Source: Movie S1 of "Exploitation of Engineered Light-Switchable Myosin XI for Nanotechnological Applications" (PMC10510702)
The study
The authors test whether an engineered plant myosin XI motor, MyLOVChar4, could be used in nanodevices. Its artificial lever arm contains a blue-light-sensitive LOV2 domain, and it ends in YFP, by which it is normally held on a surface through anti-GFP antibodies. They examine motor density, working life, storage and surface chemistry.

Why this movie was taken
It is the basic test of the motor's response to blue light in a gliding assay with purified proteins; no cells are filmed. Surface-bound motors act on actin filaments from rabbit skeletal muscle, labelled with rhodamine phalloidin (bright on dark, single greyscale panel). The motors themselves are not shown. Green Cy3 excitation stays on throughout to show the filaments; a blue LED (470 nm) above the flow cell is switched, its state printed at top right. The clock runs from 0.0 to 19.9 s over 200 frames, about 0.1 s apart; playback is twice real speed. Scale bar 20 µm. The exact surface coating is not stated for this movie.

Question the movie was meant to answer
Does filament movement differ between blue light off and on, and if so how and how soon?

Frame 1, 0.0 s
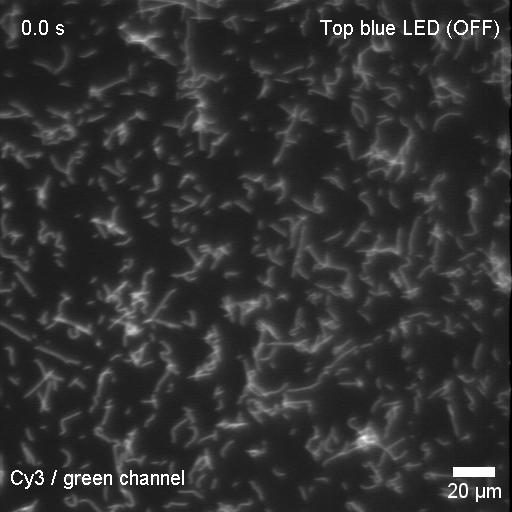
This is a stripped-down motility system: purified myosin XI motors, held on a surface, act on rhodamine-phalloidin-labelled actin filaments. In a gliding assay, each ATP-powered cycle of binding, lever-arm swing and release pushes a filament along its polar axis, pointed end leading for a motor that walks toward the barbed end. In MyLOVChar4 the lever arm carries LOV2. In other work, blue light makes LOV2's flavin bond to a cysteine and loosens its Jα helix; here that should change lever geometry, and with it the stroke's size or direction. The movie asks whether filament movement follows. Green excitation lies largely outside LOV2's absorption band, so it should report on actin without switching the motor.

With the LED off, most LOV2 domains are presumably in their dark state. Actin is abundant: filaments mostly several micrometres long, a few much longer, lie in focus, which suggests that many are held at the surface, presumably by the unseen motors. They point in all directions, as expected if they landed at random, so no common direction of travel is expected. Some bend or overlap in brighter clumps, where crossing or bundling could hinder gliding. A single frame cannot tell gliding from stationary filaments, so the dark-state speed remains open.

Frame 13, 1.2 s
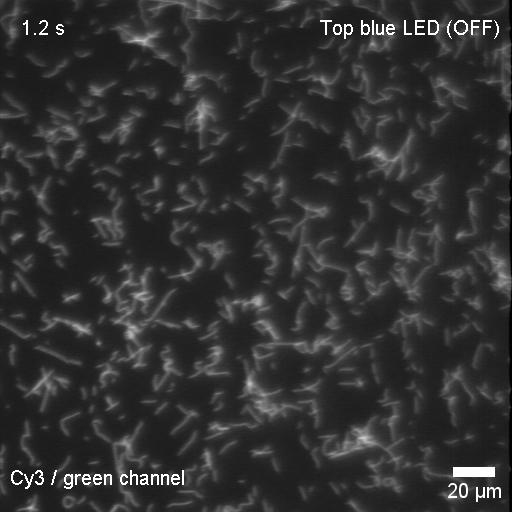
The motors are already working without blue light: dark-state MyLOVChar4 drives many filaments along their own lengths within 1.2 s. One filament in the lower centre advances several micrometres, then its front bends sharply onto a new course. Across the field the pace is modest: isolated filaments that glide steadily do so at a median of about 2.5–3 µm/s, and only the fastest tenth exceed 5 µm/s. Cloned Chara corallina myosin XI reaches about 20 µm/s in other work (PMC8872768), so this engineered motor is slow in its dark state.

Filaments move in different directions, while some straight ones to the left barely shift. Flow or stage drift would carry all together, so surface motors following each filament's own polarity explain this better. Over 40% of trackable filaments move less than 1 µm/s, and the stationary ones are probably pinned by inactive motors or nonspecific sticking.

The apparent long curved filament opens gaps as its parts separate. It may have been several filaments lying end to end, qualifying my earlier length estimate, although motor-driven breakage is possible. This slow gliding is the dark baseline for judging the blue-light response.

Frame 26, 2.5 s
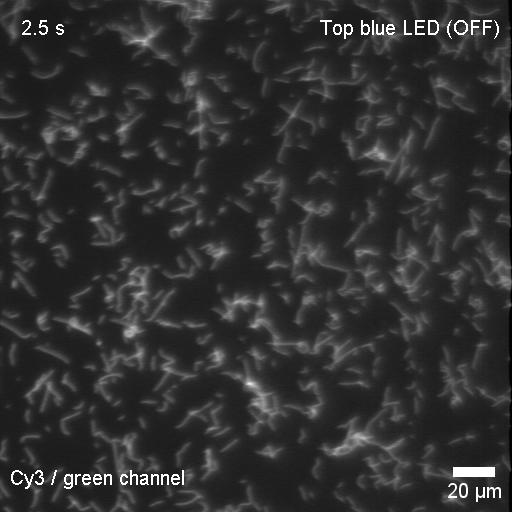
Dark-state motors keep driving filaments at the same slow pace, with no sign of the movement building up or slowing, so the baseline looks steady before blue light arrives. One filament below centre glides several micrometres along its length into a bright node within about a second, faster than the field's typical 2.5 µm/s, so filaments clearly differ in speed.

Surface contacts make the response uneven. Several straight filaments on the left and the bright nodes hold position while neighbours move past, so some actin is probably stuck or held by motors that are not cycling. Motors behind a held front would keep pushing and buckle the filament. A small ring that becomes clearer in a left-hand clump may be such a case, although overlapping filaments could look alike. A clearer candidate is a short isolated filament right of the lower-left node, which was almost straight at 1.5 s and has one end bent into a hook by about 2.1 s.

An apparent curved filament left of centre splits into separate pieces, as the longer one did earlier. Adjoining filaments parting remains the simpler explanation, but severing is not excluded.

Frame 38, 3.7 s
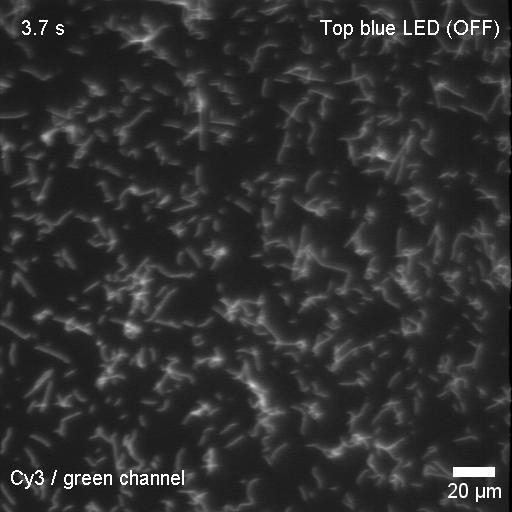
The motors are still gliding actin in their dark state, with no change of pace, so constant green excitation alone is neither halting nor speeding them over 3.7 s. The straight filaments on the left again stay put while shorter neighbours exchange places.

The clearest new event supports the earlier buckling idea. The hooked filament just right of the lower-left node closes into a tight loop about 5 µm across by about 3.0–3.4 s while staying in roughly the same place. It lies clear of its neighbours and can be followed from almost straight, through the hook, to the loop, so one filament is bending rather than two crossing. Phalloidin-stabilised actin resists bending on this scale, so thermal motion alone is an unlikely cause. Motors probably keep pushing its rear while its front is caught.

Crossings also keep changing. Lower down, a branched group draws into a compact bright patch, while the large node to its right becomes more spread out. Some bright patches are therefore probably passing overlaps of gliding filaments rather than permanent bundles, whereas the node at upper left persists and may be anchored.

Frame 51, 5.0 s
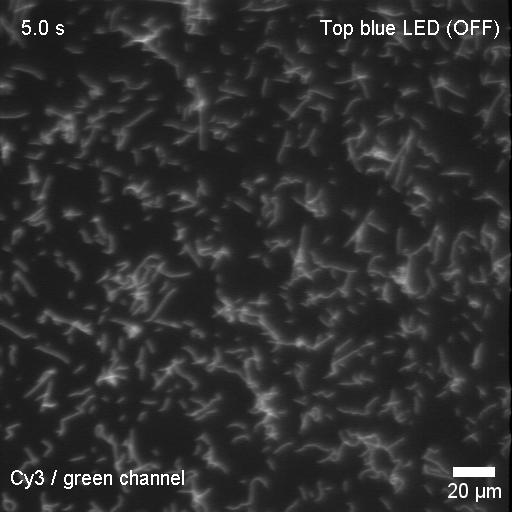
The dark-state motors keep gliding actin, and with the LED still off at 5.0 s the pre-light baseline remains steady: short filaments keep changing places everywhere, with no speeding up, stalling or shared reversal.

The tight loop beside the lower-left node does not last. By 4.5 s it has opened into a hook, and by 5.0 s it is an arch, yet the filament stays at the same spot and remains clear of its neighbours. It was therefore one bent filament rather than two crossing ones, which strengthens the buckling reading. Because it opens without gliding away, part of it is probably still held while motors swing the rest round; actin's stiffness may help open the coil.

Larger clumps are reshaped too. In the group left of centre, filaments draw into a long, narrow loop with others alongside, while a curved one stays attached at its edge. The bright streak in the lower centre thins along its upper part, probably as overlapping filaments glide away. Straight filaments still hold position on the left and also at upper right, so pinning is scattered across the surface.

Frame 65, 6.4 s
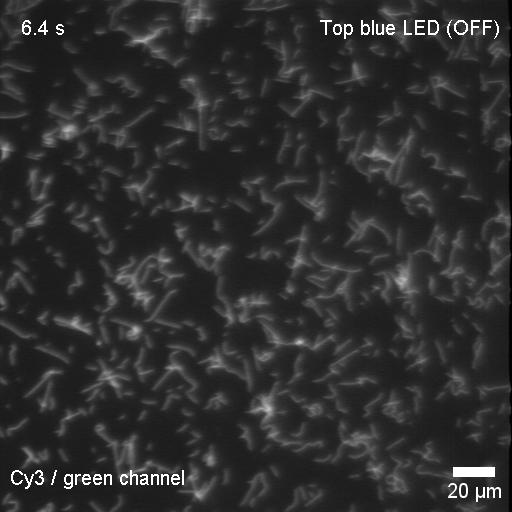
Dark-state motors are still gliding actin at 6.4 s, with no change of pace, so the pre-light baseline now spans more than six seconds under green excitation.

The clearest event is in the lower centre, where a hook-shaped filament with a trailing tail becomes a compact ring several micrometres across. The tail disappears as the ring forms, which suggests motors pushed the rear into a coil while the front was caught or steered round a tight path, although a departing neighbour could mimic the lost tail. The filament that looped earlier near the lower-left node meanwhile stays at its spot and keeps changing its bend, as expected if motors are still driving a held filament.

Nearby, the chain of filaments leading into the lower-centre node separates, leaving a straight piece clear of it, and the clump above also comes apart, opening a gap. Motors acting independently on adjoining filaments would do this without severing them. The node itself and the straight filaments on the left persist, consistent with local anchoring.

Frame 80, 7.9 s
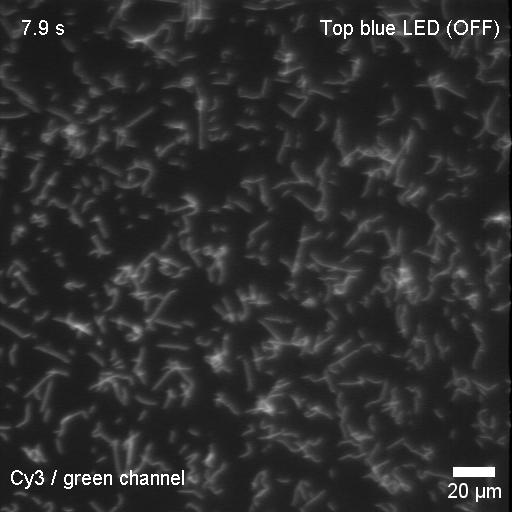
Dark-state motors continue to glide actin at the same slow pace, extending the unlit baseline to nearly eight seconds.

The best evidence yet for bending under motor force is that the short filament right of the lower-left node, which looped at about 3.4 s, coils again. By about 7.2 s it is once more a clean ring roughly 4 to 5 µm across, and by 7.9 s the ring has opened. It has not left its spot in between and lies apart from its neighbours, so it is probably held at one point while motors sweep the rest round. In simulations of filaments pinned at one end over motors, the filament likewise bends and rotates or beats (PMC12056559). The compact ring near the lower-centre node has also lost its shape, so neither coil was a lasting trap.

Nearby, the filament chain hanging from the central clump parts, and its upper piece remains beside the clump while shorter filaments rearrange below. Separate filaments gliding apart explains this without severing. Straight filaments on the left remain pinned.

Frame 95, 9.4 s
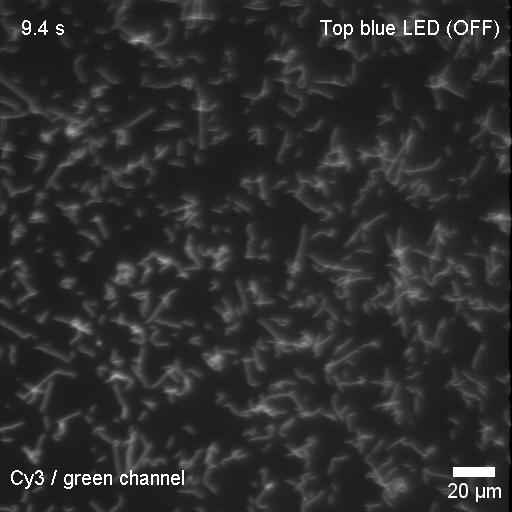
Dark-state motors are still gliding actin at 9.4 s, with no slowing or acceleration and the LED still off. A straight horizontal filament below the left-of-centre clump slides a few micrometres lengthwise toward a small node in about 0.9 s, roughly 4 µm/s, which is near the fast end of the dark range. A bent piece then occupies its place beside the node, so its leading part was probably deflected there, although another filament may have arrived.

Another filament seems to glide down from that node until it meets an arched group, whose right side curls into a rounded hook. Motors acting on separate filaments are probably making and unmaking these contacts.

The lower-centre node spreads into a chain and loses its bright core, so my suggestion that it was anchored looks weaker; it was at least partly a changing overlap. The compact node above it stays put while a filament at its upper edge pulls clear. Straight filaments farther left also remain pinned.

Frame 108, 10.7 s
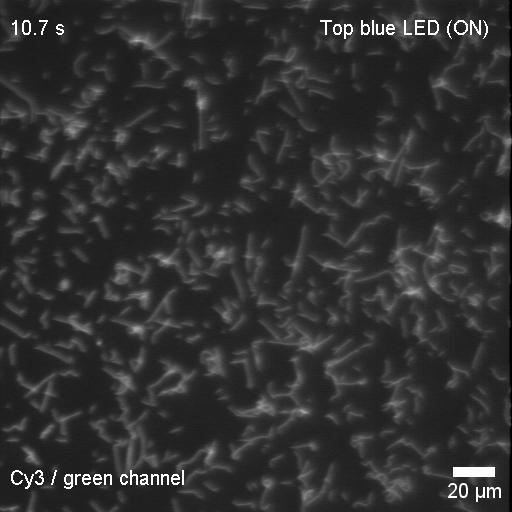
The motors respond almost at once to blue light, which comes on at 10.0 s. Actin movement across the whole field starts to quicken within about 0.2 to 0.3 s, and by 10.7 s filaments rearrange roughly 1.5 times as fast as in the dark. Tracked gliding filaments rise from a median of about 2.5 µm/s to between 3 and 4 µm/s. The flat dark baseline makes a chance drift unlikely. There is no stall and no exodus of filaments, and of 18 filaments followed through the switch none turns back, so lit motors push the same way.

In other work LOV2's Jα helix unfolds about 0.13 ms after excitation (PMC11324726). The slower climb here probably reflects how quickly LED photons convert the motor population, with unconverted motors still dragging on each filament.

The hook below the left-of-centre clump closes into a ring around the switch, having begun in the dark, then is drawn into an elongated loop by 10.5 s. The filament linking it to the node above separates, leaving a gap. The compact node that seemed fixed earlier also loosens, so it too was partly overlap. Straight filaments on the left remain pinned: light has not released them.

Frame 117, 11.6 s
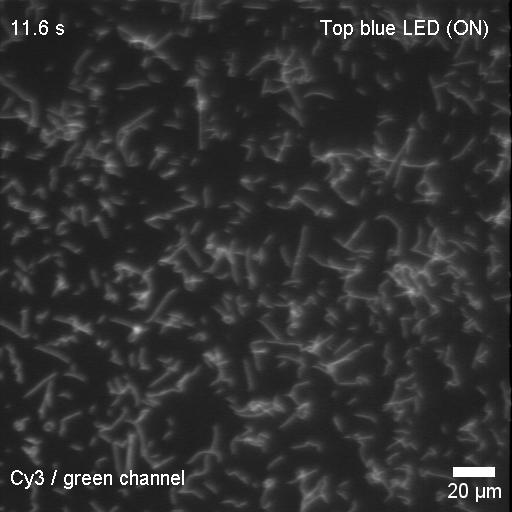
Lit motors are still accelerating: through nearly two seconds of blue light, actin movement climbs from about 1.5 to about twice its dark rate, and tracked gliding filaments now move at a median of 4 to 5 µm/s, with the fastest at 9 to 10 µm/s. A change spread over the whole field fits lit LOV2 giving the lever arm a longer stroke or the motor a quicker cycle; the frames cannot separate these. Right of centre, a curved filament turns a bend and heads toward the large clump, its rear advancing about 10 µm in 0.9 s, well above the usual dark rate. Its front lines up with an upright filament already there, so the front's apparent advance is exaggerated.

The elongated loop below the left-of-centre clump opens by 11.2 s into two strands, which stay separate. It was therefore probably two filaments by then, and my reading of one loop stretched under force looks weaker.

Elsewhere, filaments rearrange independently, with no shared direction or mass release. Straight filaments at upper left and right of centre still hold position, so pinning persists despite the light.

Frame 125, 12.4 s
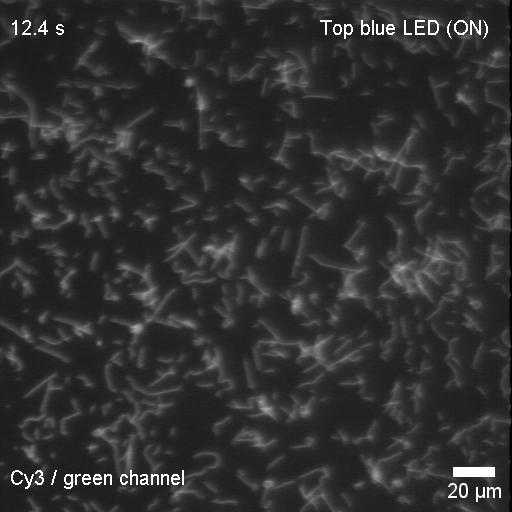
The lit motors drive actin faster still, reaching roughly 2.4 times the dark pace across the field by 12.4 s; tracked gliding filaments have a median near 6 µm/s. The rise is flattening, as expected if most motors under each filament have now been converted. Below the lower-left node, a long, wavy filament glides lengthwise down to the left, then its front turns and flattens its course. Its ends shift by roughly 11 to 14 µm in 0.8 s, among the fastest runs in the light and several times a typical dark run. If lit LOV2 is responsible, the changed lever arm probably gives a longer stroke or faster cycle, or lets go of actin sooner and drags less; gliding speed alone cannot tell these apart.

A filament leaving the left-of-centre clump also bends and moves down into the gap below it, while the clump tightens behind. Long straight filaments nearby stay pinned, so light still has not freed actin held at the surface.

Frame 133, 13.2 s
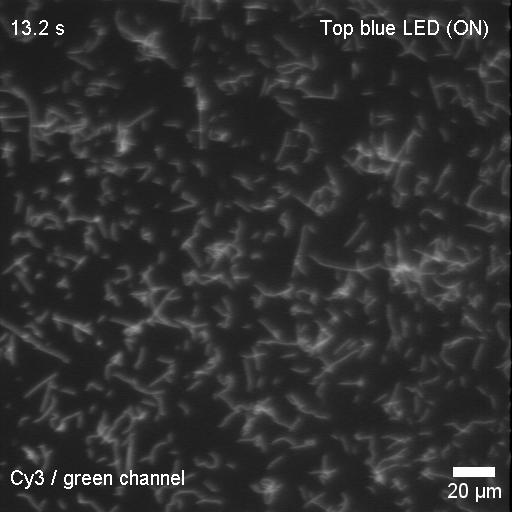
Lit motors are clearly faster than dark ones after more than three seconds of blue light: actin moves about 2.6 times as fast as before the switch, at a median near 6 µm/s, and the climb is nearly over. One filament to the lower right of the left-of-centre clump advances to the right and flattens into a shallow curve, its front covering very roughly 12 to 16 µm in 0.8 s, at the fast end of the lit range. The wavy filament from the previous note instead stays near the same course, its trailing end shifting by less than about 10 µm. Motor density and drag probably vary along each path, which spreads individual speeds.

Actin contacts also turn over quickly. Filaments spread along a chain at upper right gather into a compact clump, and the lower-centre node develops a ring-like opening as filaments move apart or bend. The held curved filament right of centre seems to lengthen toward the large clump; its near end has not moved, so a second filament probably slid into line. Phalloidin-stabilised actin would not grow this fast.

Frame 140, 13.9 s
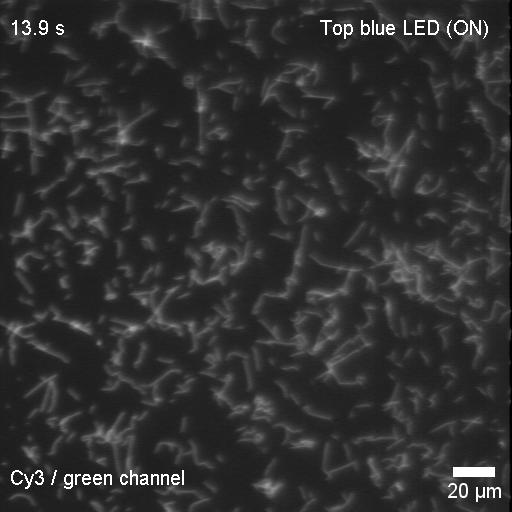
The lit motors keep pulling crossings apart, nearly four seconds into blue light. The large clump right of centre loses its bright core over 0.7 s and opens into a loose mesh as filaments slide off one another. Its brightness was therefore mainly overlap, not a stable bundle.

The curved filament leading to that clump supports the earlier suspicion: a gap opens along its outer part while its near end and main bend stay put. A second filament had probably lined up with it and has now moved on, so neither growth nor severing is needed. A short straight filament just above also holds still, showing that pinning persists in the light.

Above them, a ring-like group gives way within about 0.4 s to a bright spot crossed by a short filament, while a rounded hook appears farther right. Motor-driven bending could explain both, but filaments converging could too. Gliding across the field has nearly levelled off at about 2.6 times its dark pace, so most of the light response is already complete.

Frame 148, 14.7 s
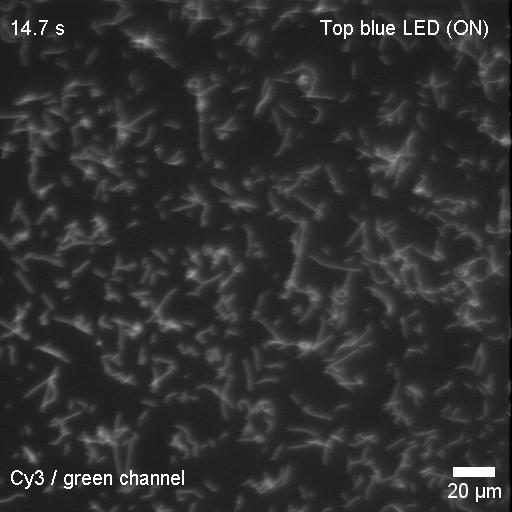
The lit motors are still reshaping actin nearly five seconds into blue light, holding about 2.6 to 2.7 times the dark pace with no sign of fading. Just below the upper clump on the right, the rounded hook from the last note tightens over about 0.4 s into a compact bright spot, which then stays put to 14.7 s. Motors probably kept pushing the filament's rear while its front was caught, piling actin into a small area. A neighbour arriving, or part of the hook gliding away, could look similar.

The large clump right of centre spreads further into open loops, supporting the view that its bright core was overlap. To its left, the curved filament holds its shape and position, as does the short straight one above it until a second filament meets its upper end to form a peak. Motors therefore drive free actin right past pinned filaments without dislodging them, even at the faster lit pace.

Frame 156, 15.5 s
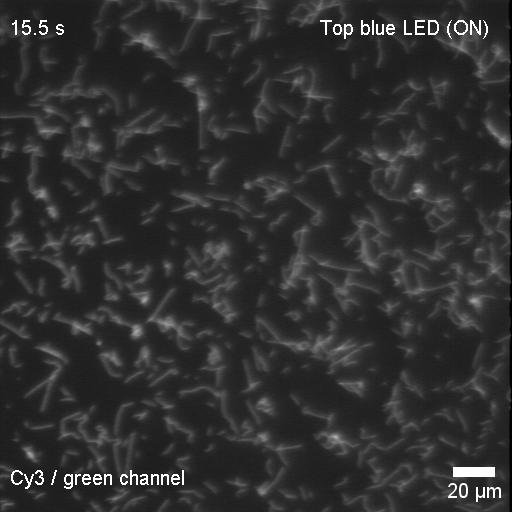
The lit motors are still remodelling actin more than five seconds into blue light, at about 2.7 to 2.8 times the dark pace, with no visible fading or shared reversal. In the lower centre, the ring-like group collapses within about 0.4 s into a compact patch, while filaments along its lower edge separate. Several filaments sliding independently explains this better than one coil tightening.

To its left, a bent filament seems to advance round its shoulder, its front reaching down very roughly 10 µm in 0.8 s. That is well above the dark pace and in the faster part of the lit range, although the path also lengthens at its rear, so other filaments have probably joined in line.

Near the upper-right clump, the compact spot formed from the hook persists while the clump beside it opens into loops. That suggests a longer-lived jam, although overlap remains possible. The straight filaments at lower left also hold position, so pinned actin still coexists with active gliding.

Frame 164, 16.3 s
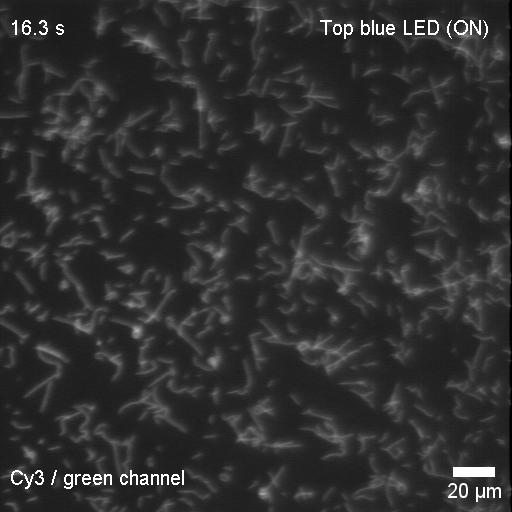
The lit motors are at their fastest so far, more than six seconds into blue light: actin moves about three times as fast as in the dark, with tracked gliding filaments at a median of 6 to 8 µm/s and no shared reversal. To the left, a filament leaves a forked group, gliding lengthwise down and to the right until it lies straight. Its front advances about 7 µm in 0.8 s, near 9 µm/s, which is ordinary for lit motors and would be exceptional in the dark.

Just above it, two neighbouring bright patches show how brief jams can be: the lower one rounds into a compact spot within about 0.3 s, then loosens by 16.2 s as a filament trails downward. Motors may have coiled a filament whose front later came free, though crossing filaments could look similar.

The compact spot near the upper-right clump also spreads into a looser group, so my longer-lived jam reading looks weaker. Straight filaments at lower left remain pinned while free actin keeps moving around them.

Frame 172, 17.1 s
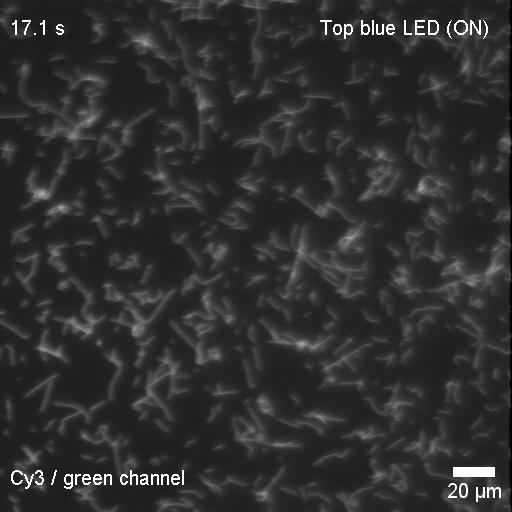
The lit motors still drive actin after seven seconds of blue light, at nearly three times the dark pace, and now they expose which filaments are held. In the lower centre, an apparently bent filament proves to be at least two: by 16.7 s its foot has parted from the upright portion. Two upright filaments then remain almost in place while neighbours clear both ends. The bend was therefore a temporary alignment of moving and pinned actin, and reading such bends as single gliding filaments has probably blurred some of my speed estimates for individual runs.

To their left, a compact spot beside the diagonal filament loosens from about 16.6 s into a small box-like ring. It had sat there since about 14.2 s, so this was a jam lasting more than two seconds rather than a passing overlap. The group to the right separates into a bright streak and a looser set as filaments slide apart independently.

The straight pair forming a V at lower left also holds still, so faster cycling around it has not torn it loose.

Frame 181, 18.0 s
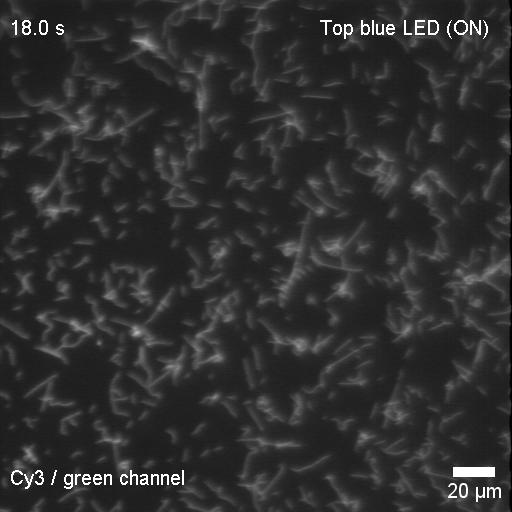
The lit motors are still driving actin eight seconds into blue light, at roughly 2.7 times the dark pace. Right of centre, moving filaments line up with the long upright filament that has been pinned there since before the light came on, so that it appears to lengthen at both ends by about 10 µm over 0.9 s. Phalloidin-stabilised actin cannot grow that fast, so separate filaments are probably sliding along a shared line. Short side bars a few micrometres apart along its lower part are probably small filaments crossing or skirting it, or folds of one that is buckling there. The crossing filaments beside it part, leaving the curved one nearby almost where it was.

One earlier reading needs correcting: the diagonal filament beside the box-like ring shortens from its upper end after about 17.4 s and is gone by 18.0 s, leaving a zigzag chain. It probably slid away once a temporary hold failed. By contrast, the lower-centre upright pair stays put.

Merging filaments make single runs here hard to time, but the field as a whole remains clearly faster than in the dark.

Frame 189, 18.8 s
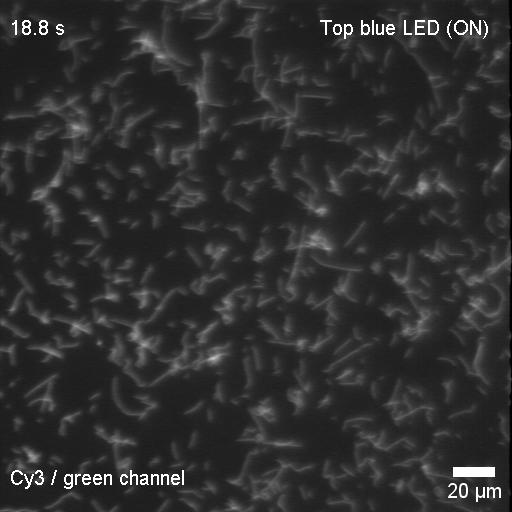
The lit motors now clear the extra filaments from the long upright streak right of centre, almost nine seconds into blue light. The streak shortens at its lower end from early in the interval and at its upper end mainly after 18.5 s, losing very roughly 10 µm in all and becoming thinner. Stabilised actin would not depolymerise this fast, so this supports the earlier reading of separate filaments sharing a line, some of which have now slid off. What remains is the straight filament that has been held there since the dark period, with a small hook at its foot.

Nearby, the zigzag chain breaks up while actin gathers into a bright streak below it. Filaments have probably slid into overlap there, since neighbouring pieces vanish as it brightens.

The lower-centre upright pair and the curved filament right of centre still hold position, so light has not freed these. Free actin around them still moves at about 2.6 to 2.7 times the dark pace, a median near 7 µm/s.

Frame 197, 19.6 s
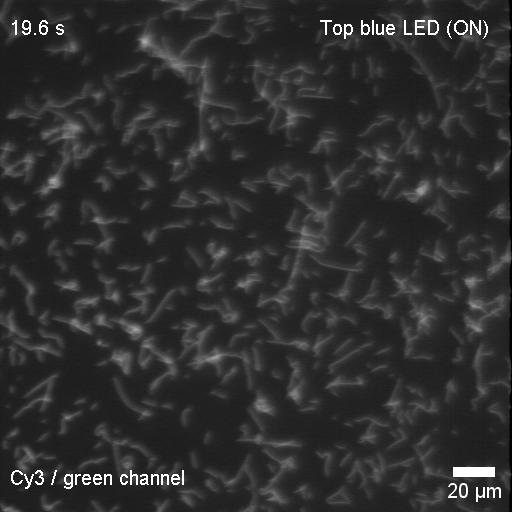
The lit motors are still driving actin after nearly ten seconds of blue light, at about 2.6 to 2.7 times the dark pace, so light has not stalled or stripped filaments from the surface. The bright streak below centre loses its long trailing part to the lower left, while a filament extends from its other side toward the held upright pair. This supports the reading of overlap. The hooked filament below it also loses its return arm while its upper end stays put, so a neighbour probably slid away.

In the left-of-centre group, actin first reaches down and left, then gathers by 19.3 s into a compact spot, either a brief jam or converging filaments. The curved and straight filaments right of centre remain held.

Taken together, blue light speeds gliding throughout the field: the change began within 0.3 s, doubled the pace by about 1.5 s, was largely complete by three seconds and has lasted since. Filaments kept their headings at the switch, so the motors changed speed rather than direction. A return to darkness would test whether the motors reset.

